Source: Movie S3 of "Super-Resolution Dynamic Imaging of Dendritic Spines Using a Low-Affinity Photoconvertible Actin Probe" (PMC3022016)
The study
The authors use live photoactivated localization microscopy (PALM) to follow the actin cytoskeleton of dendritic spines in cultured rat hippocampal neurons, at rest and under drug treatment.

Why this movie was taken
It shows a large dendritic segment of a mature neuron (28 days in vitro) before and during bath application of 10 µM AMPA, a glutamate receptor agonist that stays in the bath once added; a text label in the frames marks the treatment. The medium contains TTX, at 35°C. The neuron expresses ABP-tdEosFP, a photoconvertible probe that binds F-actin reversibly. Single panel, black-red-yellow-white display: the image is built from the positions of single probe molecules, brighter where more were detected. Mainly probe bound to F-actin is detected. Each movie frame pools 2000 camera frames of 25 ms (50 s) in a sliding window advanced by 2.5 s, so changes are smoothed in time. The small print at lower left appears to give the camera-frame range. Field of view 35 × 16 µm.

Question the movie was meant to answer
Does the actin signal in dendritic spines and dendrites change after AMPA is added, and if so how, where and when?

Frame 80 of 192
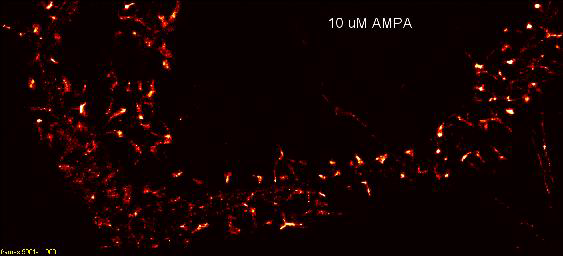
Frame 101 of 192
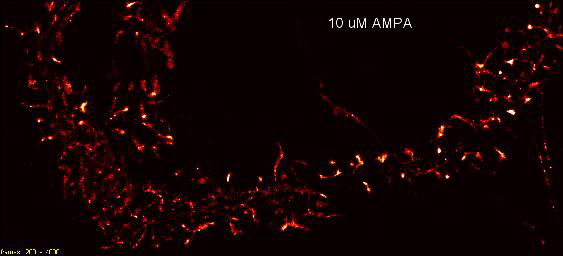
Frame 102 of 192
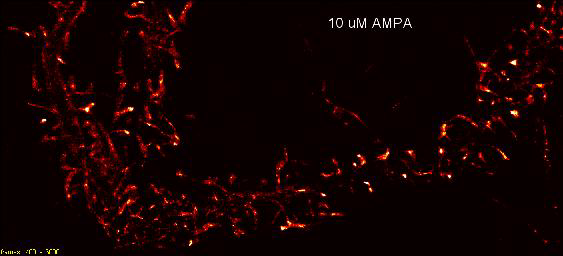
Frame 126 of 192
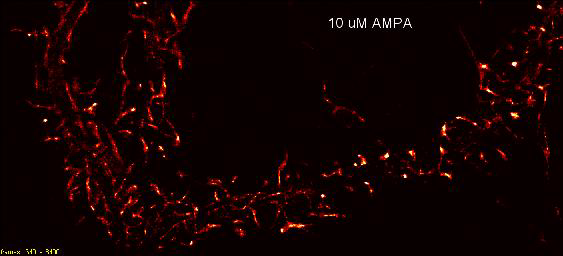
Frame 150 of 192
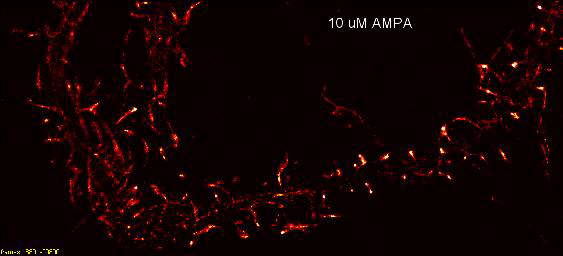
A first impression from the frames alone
Long, aligned shaft actin strands take over where dense spine clusters were lost. Seen: compact clusters at the bend give way to weak grain (about 77-88), then a mesh (93-101), then parallel oblique strands that recur in non-overlapping windows (102-181). Established: bath NMDA in hippocampal neurons removes spine F-actin and builds shaft filaments by a calcium- and formin-dependent route (PMC9558009). Inference: AMPA may trigger a similar programme with TTX present. Older shaft bundles unmasked or brought into focus are an alternative, and no actin is seen moving from spine to shaft. The strands are first distinct only after the recording break, whose real length is unknown.

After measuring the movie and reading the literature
Aligned actin strands appear in shaft after AMPA
In one stretch of one nerve cell, several minutes after a glutamate-receptor activator was added, actin spots gave way to lines running along the branch; the authors' own figure shows one such line, later studies describe the same kind of change with related stimuli, and a shift of focus during a recording break is not ruled out.

What could not be tested comes first: there is one AMPA-treated neuron, no vehicle series with a recording restart, no depth or membrane channel and no blocker. Cause and mechanism are untested.

Before AMPA, actin sits in compact spots, as expected for spines. Afterwards the left dendrite loses a quarter of its signal by frame 101 and the spots thin out. Lines then appear in the shaft at the bend and recur in windows sharing no camera frames. Alignment with the shaft is near zero in 6 of 6 windows through frame 101, and passes p<0.05 in 3 of 5 later ones, reaching 0.38. The untreated neuron S1 shows none in 15 of 15 windows. Within the AMPA field, however, only 1 of 3 regions shows a clear effect. The right dendrite shows none; the lower is weak and already mildly aligned by frame 61.

Several measures go against the reading. Summed aligned length is 0.6-6.7 µm before and 7.4-10.8 µm after, but S1 reaches 7.9 µm and the right dendrite 10.5 µm. Other boxes reach p=0.003 by chance before the break. The upper-left part of the claim is too sparse to test. Hence I rate the observation partly confirmed.

Timing also needs care. Clear lines arrive across a break between frames 101 and 102, where the image shifts by 2-4 pixels. In S4, faint shaft grain builds from 81 to 101, but no line beats other orientations until 102. Strands shift or turn over within about 100 s and dissolve by frame 190. The last frame copies frame 102.

Mainly filament-bound probe is detected, so polymer in the shaft is the simplest reading; new assembly is inferred. The main rival is optical: untreated Fig. 2B shows bright actin lining shaft edges, and local tilt or swelling could bring it into the thin slice. The steady right dendrite argues against a whole-field focus jump only. No spine-to-strand movement is seen.

The source reports raised shaft actin, plots the spine/shaft ratio, and in Fig. 6A at 450 s displays one strand, without describing strands in the text I read. Later, NMDA was shown to remove spine F-actin and build long shaft filaments (PMC9558009), and glutamate/glycine to yield longitudinal fibres (PMC7371643). What remains new is the AMPA trigger, the regional restriction and quick turnover, from one cell. I call it a new case of a known kind, with modest confidence.

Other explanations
(a) Change of focal depth at the restart, or local swelling or tilt that moves cortical shaft actin into the ~500 nm slice (about 35%). For: Fig. 2B, an untreated fixed neuron, has bright lines along the shaft edges. For: the main step coincides with the break and a 2-4 px shift. Late in the movie the bend dissolves (line area 626 to 249 px, frames 181-190) while the right side rises (664 to 782 px), which a tilt could give. Against: the right dendrite barely changes across the break (575 to 558 px; shift-corrected r 0.79 v 0.55 at the bend); focus was actively held.

(b) Older strands unmasked by loss of bright spines (about 5%). Late strand positions carry no consistent contrast in frames 1-101 for the 122 and 142 masks (|z| up to 1.5). Exceptions: 102 mask z 2.6 at frame 1, 2.0 at 81 and 2.7 at 101; 162 mask z 3.6 at 21 and 1.9 at 41. Lateral shift weakens the test.

(c) Collapsed spine necks or filopodia lying along the shaft (about 4%). In S4 a spine neck meets the long strand at its side while the strand runs past it; short strands are not excluded.

(d) Display scaling, splice or compression (about 1%). Lines persist in independent windows.

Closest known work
Nearest: PMC9558009 (opened). Same: cultured rat hippocampal neurons, spine F-actin lost and long shaft bundles formed within minutes, live F-actin probes. Differs: 50 µM NMDA, oxygen-glucose deprivation or veratridine; filaments very stable; INF2 mechanism tested. AMPA-receptor block did not prevent the veratridine response. No added-AMPA test in the passages read.

PMC7371643 (opened). Same: dendritic F-actin becomes longitudinal fibres after glutamate/glycine (2 min), calcium- and NMDA-receptor-dependent; TTX reduces it only partly (0Mg/Gly/Bic stimulus). Differs: fixed STED, 8-13 DIV, rings to fibres.

PMC6669925 (opened): resting shafts hold patches of linear and branched actin; supports the unmasking rival.

PMC5140269 and PMC11326776: search entries only.

PMC3022016: the source.

Left as new: AMPA as the added agonist, confinement to one region, and quick turnover, all from 1 neuron and with cause untested.

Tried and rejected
Structure-tensor coherence and object elongation rose only weakly after the break. Total skeleton length and aligned length do not separate strands from early clusters, S1 or the right dendrite. The fixed-position unmasking test is limited by shift. The shift-tolerant S4 scan finds chance matches in early frames (contrast 91 and 95 at frames 1 and 21, not continuous) and is beaten by cross-oriented lines at 81-101, so it cannot date onset before the break. The right-hand box also shows chance order before the break (p 0.003 at frame 11; 0.014 and 0.026 at 97 and 101), so single p values near 0.02 in a check or 23 are weak; the run of later windows carries the weight, and neighbouring windows are not fully independent. Upper-left: too few pieces. Frame 192 rejected as a duplicate of 102. Camera-frame labels not readable with certainty; adjacent windows 12001-14000 and 14001-16000 is my reading.

